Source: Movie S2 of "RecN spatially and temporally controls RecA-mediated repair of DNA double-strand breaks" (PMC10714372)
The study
The authors switch on RecN from an arabinose-inducible promoter at different times in Escherichia coli lacking its own recN gene, and examine nucleoids and survival after DNA damage by mitomycin C (MMC). RecN is an SMC-like protein involved in DNA double-strand break repair.

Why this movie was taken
It is the live-cell imaging of a RecN mutant, K35A, altered in the Walker A (ATPase) motif; a companion movie shows normal RecN. ΔrecN cells were treated with MMC (1.5 µg/ml) for 90 min, released into MMC-free medium with arabinose for 30 min, then mounted on an agarose pad with arabinose. Green is GFP-RecN K35A; magenta is HU-mCherry, a nucleoid-associated protein that marks the DNA. Single merged panel, 100× objective, one image per minute. The printed clock runs from 30 to 70 min, apparently counted from release into arabinose. A scale bar is drawn; its length is not printed (2.0 µm in the matching figure).

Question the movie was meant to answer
Where is the mutant RecN relative to the nucleoids, and what happens to both signals over time?

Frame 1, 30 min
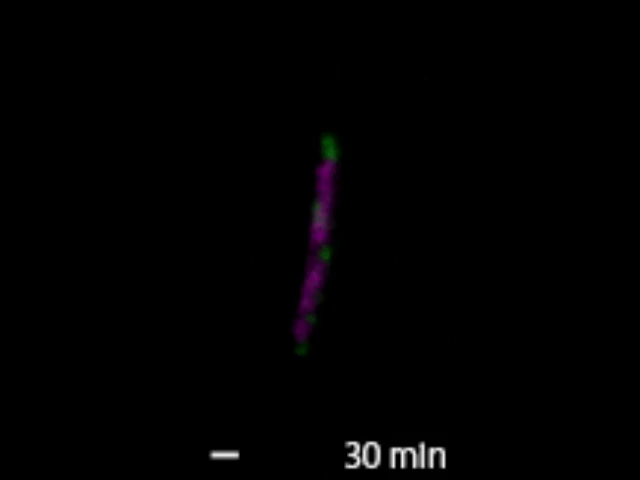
This is an *E. coli* cell trying to recover from DNA crosslinks made by mitomycin C. Processing or replicating crosslinked DNA can produce double-strand breaks; RecBCD prepares the broken ends, RecA pairs them with an intact copy, and the SOS response switches on repair genes and delays division. RecN normally comes on early in SOS and is recruited to breaks through RecA. In vitro, RecN on single-stranded DNA captures a second DNA when ATP is bound, with no need to hydrolyse it (PMC6856136). Here the cell went through the damage without RecN and is only now making K35A, altered in the Walker lysine that normally contacts ATP's phosphates. Earlier work found that K35A still reaches MMC-induced breaks but is not disassembled afterwards (PMC6856136). The open question here is what it does when supplied this late.

The RecN-marked poles lie about 15.6 µm apart if the bar is 2 µm, as expected for an SOS filament, although the envelope is not imaged and a finished septum could go unseen. HU-mCherry shows DNA along most of the length, with a clear weak stretch near mid-cell and another toward the GFP-poorer pole. RecN K35A sits at both poles, most strongly at one, in small clusters at the nucleoid edge and the mid-cell thinning, and in one sizeable patch overlapping HU that holds roughly a quarter of the signal. GFP-RecN also forms foci at poles and between nucleoids in unstressed cells (PMC12462666), so these sites alone do not indicate a response to damage or a mutant defect.

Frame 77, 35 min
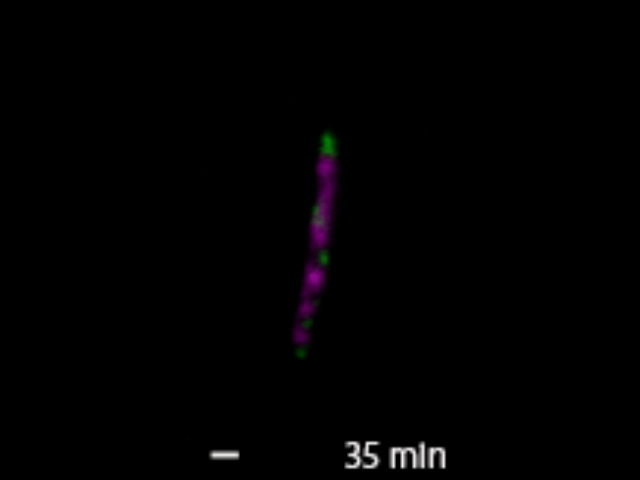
The cell is already growing while its damaged DNA becomes less evenly distributed. The RecN-marked poles move apart by about 2–3% in five minutes, so wall synthesis continues. HU-mCherry gathers into lumps: the one just beyond the mid-cell thinning brightens by about half and the one beside the GFP-richer pole by about a quarter, while the weak stretches toward the GFP-poorer pole deepen. Local DNA compaction or partial separation of nucleoid masses probably explains this, since signal moves from the stretches into the lumps. HU redistribution or sharper focus could contribute, as the GFP clusters look crisper too. HU still crosses every gap, so the nucleoids have not cleanly divided.

GFP-RecN K35A keeps its polar caps, mid-cell cluster and the patch overlapping HU, without spreading over the DNA. The larger cap gains about a fifth in signal, as expected while arabinose still drives synthesis, although GFP maturation could add to it. Clusters that persist for five minutes are unlikely to be freely diffusing protein; they fit aggregates, or assemblies held in the spaces the nucleoid leaves free. The brightest HU lump carries no obvious RecN signal, so the mutant need not be causing the clumping.

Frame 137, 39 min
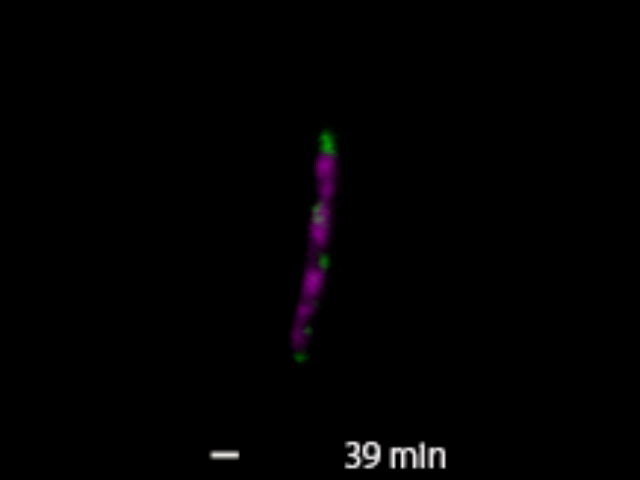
The filament is still growing: its poles move apart by another 2.5–3% in four minutes, so wall synthesis continues at about 0.6–0.7% per minute. The HU-marked masses on either side of mid-cell sit slightly farther apart, with the thin stretch still between them. Stretching of the cell or early DNA separation could each explain this, but HU still bridges the gap.

HU-mCherry also rises by about a fifth along the whole cell. That excludes net bleaching for now and fits continued HU synthesis, mCherry maturation or more HU on the DNA, though illumination or focus could contribute. The brightest lump broadens without brightening, and the DNA near the GFP-poorer pole looks smoother and longer, so the lumpiness at 35 min was not the start of steady compaction.

GFP-RecN K35A keeps the same polar caps and clusters, and the larger cap gains a further tenth or so. The mid-cell and pole-proximal clusters shift toward the GFP-poorer pole, probably carried along by growth. The cap there blurs and sharpens again, likely through focus. The mutant is still not spreading onto the DNA; the overlapping patch remains the exception, though overlap alone does not prove binding.

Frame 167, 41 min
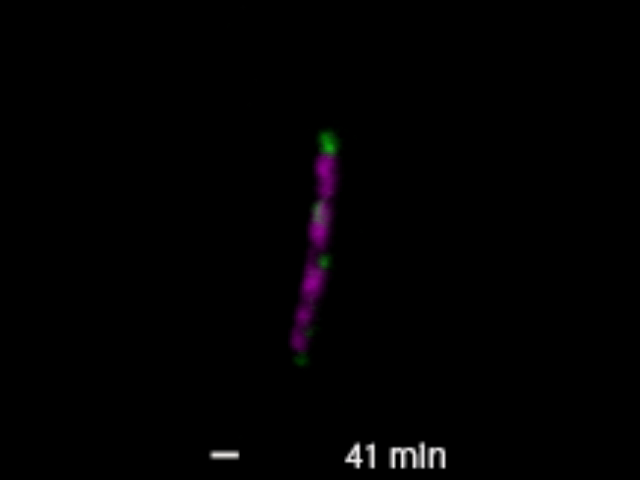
The cell keeps making protein while the layout of its DNA holds. HU-mCherry rises by about another 14% along the filament, and the RecN K35A cap at the GFP-richer pole gains nearly a fifth in two minutes, though part of so quick a rise could be focus. The poles move apart by a further 1% or so. The GFP-poorer pole and the HU-marked masses nearest it move slightly outward while the mid-cell RecN K35A cluster stays put. DNA in that half therefore seems to be carried along with the elongating cell, though so small a shift could include tilt or focus.

RecN K35A remains in the same places. The small cluster at the nucleoid edge near the GFP-poorer pole fades in the last minute and the neighbouring cap dims and softens. Both could be drifting out of focus; the HU signal beside them does not fade, so dispersal is possible, but one frame cannot establish it. The patch overlapping HU goes from two spots to one elongated streak without spreading along the DNA. Two neighbouring spots that are less well resolved would look the same, so this is not evidence of wider loading onto the nucleoid.

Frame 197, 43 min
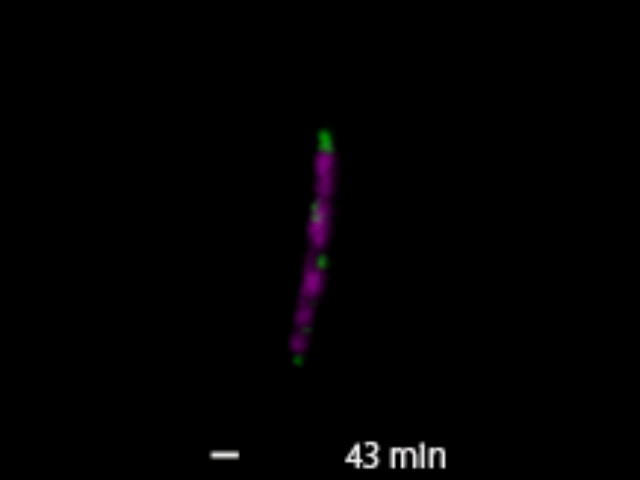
The filament keeps lengthening: its RecN-marked poles separate by about 1.5% in these two minutes, at the same pace as before, so wall synthesis has not paused.

All the large RecN K35A sites dim together. The bigger cap and the overlapping patch lose roughly a fifth to a third of their signal while the mid-cell cluster changes least, and HU-mCherry slips by about 6%. A joint loss across separate assemblies within a minute is more likely focus or illumination than protein leaving all of them at once. The positions do not change. The cap at the GFP-poorer pole sharpens into a compact spot again and the faint cluster near it persists, so their dimming at 41 min was probably focus rather than dispersal. The overlapping patch resolves into two spots again, which fits a stable pair, variably resolved.

The HU-marked DNA near the GFP-poorer pole looks slightly rounder and more distinct, but HU still bridges the lumps, so they have not clearly separated.

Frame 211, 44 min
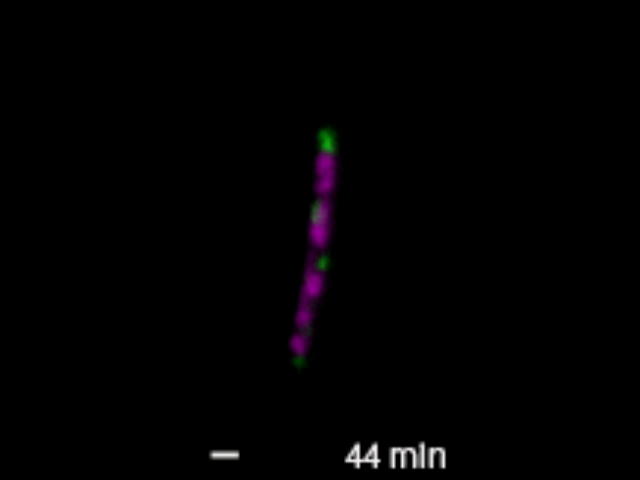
The damaged DNA keeps its arrangement of joined lumps, and the RecN K35A signal that dipped at 43 min is back. The cap at the GFP-richer pole and the overlapping patch regain about a quarter to a third of their signal in one minute, too fast for new synthesis, so the protein had not left. HU-mCherry becomes crisper and about 8% stronger overall, most of all in the lump at the GFP-poorer pole, which gains about a third. Sharper focus, perhaps with a small tilt, is the likelier cause than new HU or a sudden compaction. This view shows that the nucleoid really is uneven, with dense masses joined by weaker stretches, including the one at mid-cell, which looks slightly wider. Some of the apparent smoothing at 39 min was probably focus too.

RecN K35A stays at the poles and in the DNA-poor gaps. The cap at the GFP-poorer pole and the faint cluster near it soften while the neighbouring HU sharpens; they may lie at a different depth from the DNA, but the same cap has blurred and recovered before. The patch overlapping HU merges into one again, as expected for a stable, variably resolved pair. Elongation over one minute is too small to judge.

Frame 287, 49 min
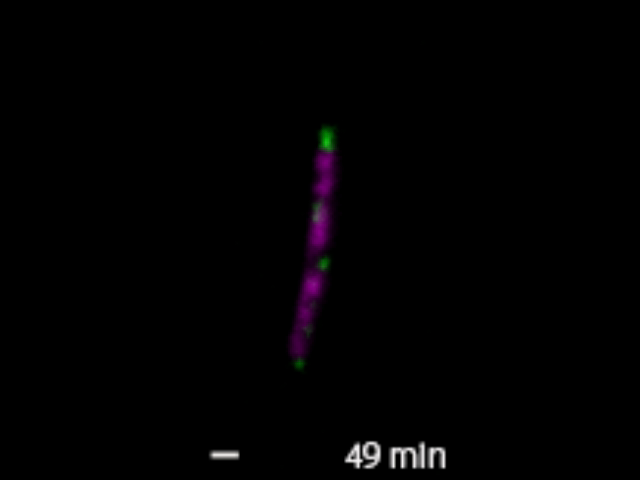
The cell-wide HU-mCherry rise has turned: the signal peaks near 45 min, then falls by about a tenth by 49 min. The loss is uneven. The DNA lump nearest the GFP-poorer pole loses nearly 40% and its distinct shape, and the thin stretch separating it from the next lump fills in, so the rounding at 43 min was not the start of separation. The DNA there may be loosening, or breaks processed by RecBCD may be losing some DNA, but HU intensity cannot show either. The adjacent RecN cap sharpens as this lump blurs, so a tilt remains a simple explanation, with bleaching possibly adding to the dimming.

The patch of RecN K35A overlapping the DNA begins to weaken, losing about a quarter from 45 min while the cap at the GFP-richer pole and the mid-cell cluster lose less than a tenth. K35A may be leaving or turning over at that one DNA-overlapping site; bleaching unmatched by new protein could also do it. The mutant otherwise keeps both poles, the mid-cell gap and faint spots along the nucleoid edge, and does not spread onto the loosened-looking DNA. The poles move apart by 1.5–2%, so growth continues at about 0.3–0.4% per minute.

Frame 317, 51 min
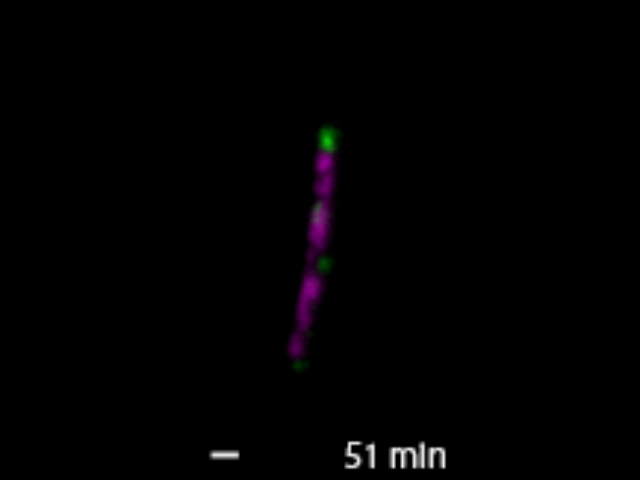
The DNA-poor stretch at mid-cell widens, from about 1.8 to 2.3 µm between the facing edges of the two large HU masses if the bar is 2 µm. Most of the shift comes from the mass toward the GFP-poorer pole moving or retracting away from the gap. HU still bridges it, so this is partial separation of the masses, or local compaction, rather than clean division.

The terminal lump near the GFP-poorer pole regains a more compact outline, and the thin stretch joining it to the next mass reappears. Its shape change at 49 min was therefore probably focus or tilt, but its HU-mCherry brightness recovers only slightly, so some loss of HU signal there, by bleaching or from the DNA, remains possible. HU sharpens along much of the filament while the RecN K35A cap at that pole, the mid-cell cluster and the larger cap all broaden. The clusters may lie at a different depth from the DNA, or the two colours may focus differently.

RecN K35A is probably not dispersing from the large sites, though the faint spots along the nucleoid edge have almost gone. It keeps its DNA-poor positions and the one overlapping patch. The poles move apart by a little under 1%, in line with slow growth.

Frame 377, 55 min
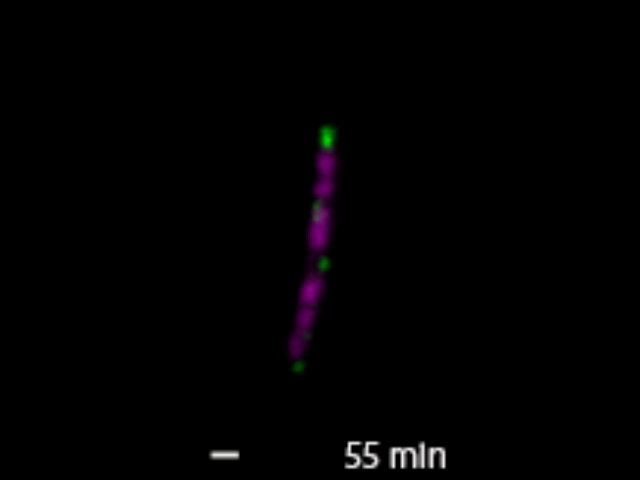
The two halves of the damaged nucleoid separate further. HU-mCherry in the mid-cell bridge drops within the first minute, from about a fifth to about a seventh of the flanking masses, and stays there through 55 min. The masses beside it change little in brightness, so general bleaching or dimming cannot account for this; DNA or HU thinning in the bridge is more likely. A fine trail still spans it. A shallow notch also appears in the half toward the GFP-poorer pole; it is slight enough that focus could produce it.

The K35A assemblies remain intact after more than 20 minutes: the mid-cell cluster and the cap at the GFP-poorer pole tighten again, and the faint spot at the nucleoid edge near that pole returns to the same place, though weaker than before. This supports persistent clusters moving in and out of focus. The mutant gains no new overlap with DNA, and the one overlapping patch stays put. If these assemblies are engaging breaks, they show no sign of gathering the DNA around them; the DNA beside the mid-cell cluster is thinning instead. The poles separate by about 1.5%, so the cell is still slowly elongating.

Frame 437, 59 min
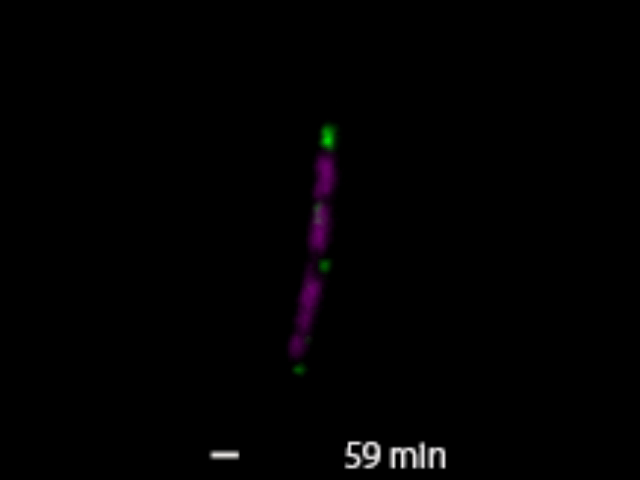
The DNA begins to draw back from the GFP-richer pole. The end of the HU-mCherry mass there recedes while the RecN K35A cap stays put or moves slightly outward, opening roughly 0.3 µm more DNA-poor space between them if the bar is 2 µm. By 59 min the two HU lumps of that end mass look like one, so the nucleoid end may be gathering inward; loss of signal from its outer tip would look similar. The stretch between this mass and the next is clearer too. HU dims by nearly a fifth along the cell, probably partly through bleaching or focus. The notch seen at 55 min is gone within a minute and returns only faintly, so it was not a lasting split.

The one RecN K35A patch overlapping DNA loses about a third of its signal over these four minutes, while the cap at the GFP-richer pole holds its level. The mutant's distribution is therefore tilting away from the DNA, by turnover, release or unequal bleaching; no protein is seen travelling between the two. The GFP-poorer cap and its faint neighbour soften, then recover within a minute, again favouring lasting assemblies. The poles move apart by about 1%, consistent with slow growth.

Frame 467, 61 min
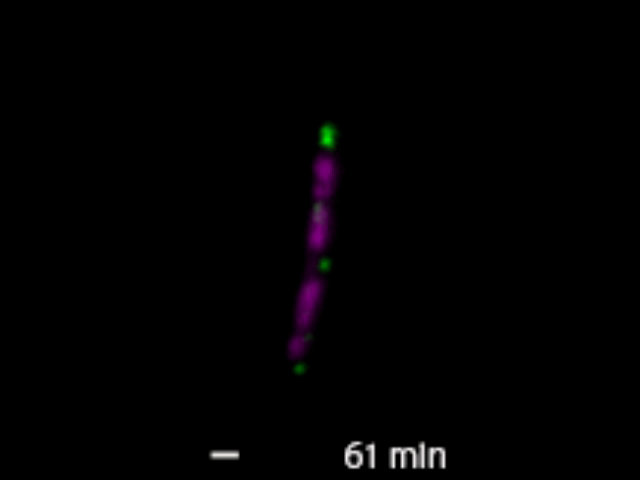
The DNA continues to draw back from the GFP-richer pole: the gap between the RecN K35A cap and the nearest HU-mCherry edge grows by a further 0.2 µm or so. The apparent merging of that end mass at 59 min did not hold, for it shows two lobes again within a minute, but its outer edge does not return. HU brightens by about a fifth along the filament between 60 and 61 min. Bleaching cannot reverse like that, so the dimming at 59 min was at least partly focus or illumination.

At mid-cell the near edge of the mass toward the GFP-poorer pole recedes slightly. The bridge almost vanishes at 60 min and is visible again at 61 min, when the whole nucleoid brightens, so the halves are still joined by a thin trail of DNA.

RecN K35A keeps every position. The mid-cell cluster and the GFP-poorer cap spread and dim at 60 min, then become compact again, as they have before, so these are probably lasting assemblies. The mutant has not spread from its one overlapping patch onto the rest of the DNA. The filament shows no measurable elongation over these two minutes.

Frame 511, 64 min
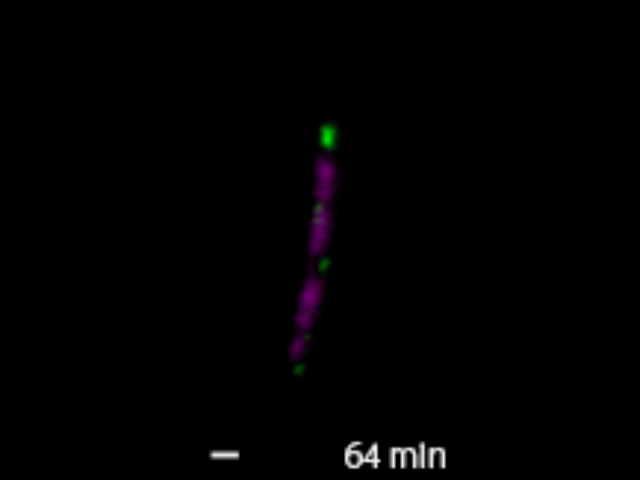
The end of the nucleoid retreats further from the GFP-richer pole, by another 0.2 µm or so. HU-mCherry next to the RecN K35A cap falls by nearly half, and the outer end of that mass is now clearly detached from the cap. DNA gathering away from the pole would produce this, and so would loss of DNA or HU from the tip; the marker cannot separate them. HU also dims by about a fifth overall, with focus and bleaching both possible, but dimming alone would not move the edge.

The mid-cell gap has not widened: the HU-marked mass on the GFP-rich side now reaches slightly farther into it. The mass on the other side looks faintly two-lobed by 64 min, but only in this frame, and such subdivisions have not lasted before.

The GFP-poorer polar cap spreads and fades to 63 min, then tightens within a minute at the same pole, as its faint neighbour also recovers. RecN K35A there probably remains assembled rather than dissolving and reforming. The mid-cell cluster ends more elongated but in place, and the overlapping patch again resolves into two spots without spreading over the DNA. Elongation has slowed to about 0.5% over these three minutes, barely measurable.

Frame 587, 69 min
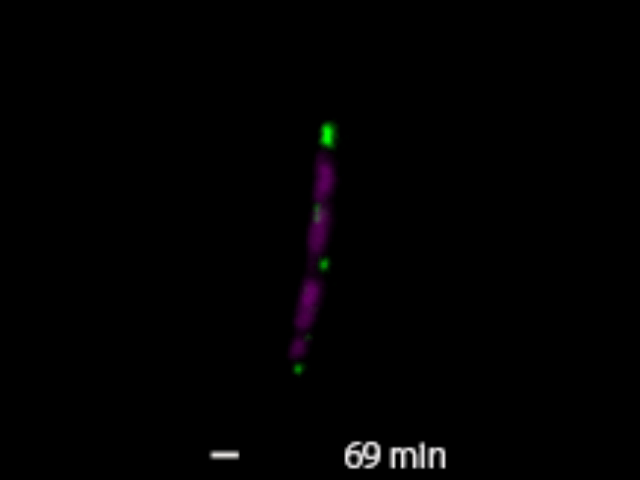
RecN K35A builds up in its DNA-poor sites late in recovery. The GFP-poorer cap and the mid-cell cluster each gain nearly half in signal and the larger cap about 15%, while the patch overlapping DNA gains least in absolute terms. Continued arabinose-driven synthesis could feed assemblies already in place; sharper focus probably helps, because the spots also tighten.

The DNA ends this interval more simply divided than it began. The two lobes nearest the GFP-richer pole join into one mass by 66 min and stay joined, and that mass keeps its distance of nearly 2 µm from the middle of the cap. Weak stretches separate the four masses, and the mid-cell stretch holds only a thin HU trail. The two-lobed look of the mass beyond mid-cell at 64 min is gone by 65 min and does not settle into a split. Overall HU-mCherry changes little.

The mutant still occupies the same sites after nearly 40 min. Stable assemblies, possibly aggregates, excluded by the nucleoid would explain this, but so would ordinary RecN storage at poles and gaps, so it cannot be credited to lost ATPase function. Elongation is undetectable here, after a total of about 14–16% since 30 min. Growth has therefore nearly stopped, which a division block alone does not explain; severe damage or pad conditions probably contribute.

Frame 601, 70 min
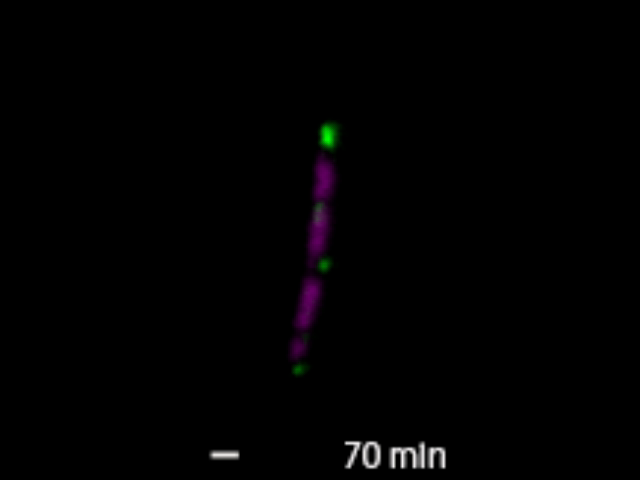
The cell ends the movie with its damaged DNA in four masses joined by thin stretches and most RecN K35A outside them. In this last minute the cap at the GFP-poorer pole broadens and dims, and its faint neighbour weakens. The HU-mCherry masses on both sides of mid-cell look slightly fuller, narrowing the gap a little. A change this small within a minute is probably focus, so neither RecN dispersal nor DNA decompaction needs to be invoked. No elongation is measurable.

Forty minutes of imaging shows no recruitment of the mutant across the nucleoid, but the nucleoid itself has been reorganised. Since 30 min the mid-cell bridge has fallen from over a quarter to about a tenth of the flanking HU, and the DNA has drawn back from the GFP-richer pole since 55 min. In the companion movie normal RecN also sits at the poles and in gaps throughout, so this location does not mark the mutant as defective. What differs is the DNA: there the gaps between nucleoids fill with HU-marked material, while here they empty. Failure of K35A to bring nucleoid masses back together would fit, but this is one cell of each, and neither repair nor survival is measured.

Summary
After MMC damage, *E. coli* processes double-strand breaks through RecBCD and RecA while SOS blocks division. RecN joins through RecA and can capture a second DNA in an ATP-binding-dependent way in vitro (PMC6856136). This ΔrecN cell received only K35A, after the damage. At 30 min, RecN K35A already sits at both poles, in the mid-cell thinning, at the nucleoid edge and in one patch overlapping HU. It keeps these sites to 70 min, but the balance shifts: the GFP-richer cap more than doubles, while the overlapping patch loses over a third of its signal, mainly between 45 and 59 min.

The cell lengthens by about 14% between its poles (15.6 to 17.8 µm if the bar is 2 µm). Growth slows from about 0.6% per minute before 45 min to almost nothing after 60 min. The envelope is not imaged, so septa cannot be judged. HU-mCherry rises by about 65% to 45 min, then falls back to near its starting level. The DNA goes from nearly continuous to four masses. Many minute-to-minute changes reverse and are probably focus, but three last: the mid-cell bridge thins from 52 min, the DNA draws back about 0.7 µm from the GFP-richer pole between 55 and 66 min, and the two lobes at that end fuse by 66 min.

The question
In this cell, most RecN K35A lies outside the nucleoids: at the poles, beside the mid-cell thinning and at the nucleoid edge, with one overlapping patch that never spreads. Over time the mutant accumulates at the GFP-richer pole and weakens over the DNA, and the HU-marked DNA becomes more segmented rather than rejoining.

The companion movie changes how this reads. Normal RecN also stays at poles and in gaps between nucleoids, so location does not distinguish the mutant. With normal RecN, however, the HU signal rises about sixfold and the gaps fill in by 70 min, whereas here HU falls after 45 min and the mid-cell gap empties. That fits a failure of K35A to restore the nucleoid. In other work, RecN-dependent nucleoid merging accompanies repair of MMC damage (PMC5343486). One cell of each, and a display that saturates in the normal-RecN movie, cannot prove it, and neither movie measures repair.

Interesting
1. RecN K35A builds up at one pole while the DNA-overlapping patch fades. *E. coli* aggregates collect at the old pole and at mid-cell because nucleoids exclude them (PMC3636022), so this may be misfolded or unbound protein. Fairly sure of the pattern, unsure of the cause: new protein and moved protein look alike. Earlier work reported that K35A reaches breaks but is not disassembled (PMC6856136), so the fading patch is unexpected and could be bleaching. Test: co-image the aggregate marker IbpA, and photoconvert the patch to see where its protein goes.

2. HU rises, then falls, while DNA masses separate and one end retreats. In other work, *recN* mutants show falling nucleoid DNA stain during recovery from MMC, taken to suggest DNA degradation (PMC10165496). Bleaching may explain part of the fall in HU, but not the moving edge or the selective thinning of the bridge. Fairly sure of the movement, unsure of DNA loss. Test: label DNA directly with a dye, image with fewer exposures, and repeat without RecBCD nuclease activity.

3. The overlapping patch and mid-cell cluster move about 35% farther apart, mostly by 41 min, exceeding overall elongation. Growth may be locally uneven, or the cluster may slide along the DNA-poor gap. Low confidence, since tilt could contribute. Test: pulse-label the cell wall and track clusters in three dimensions.

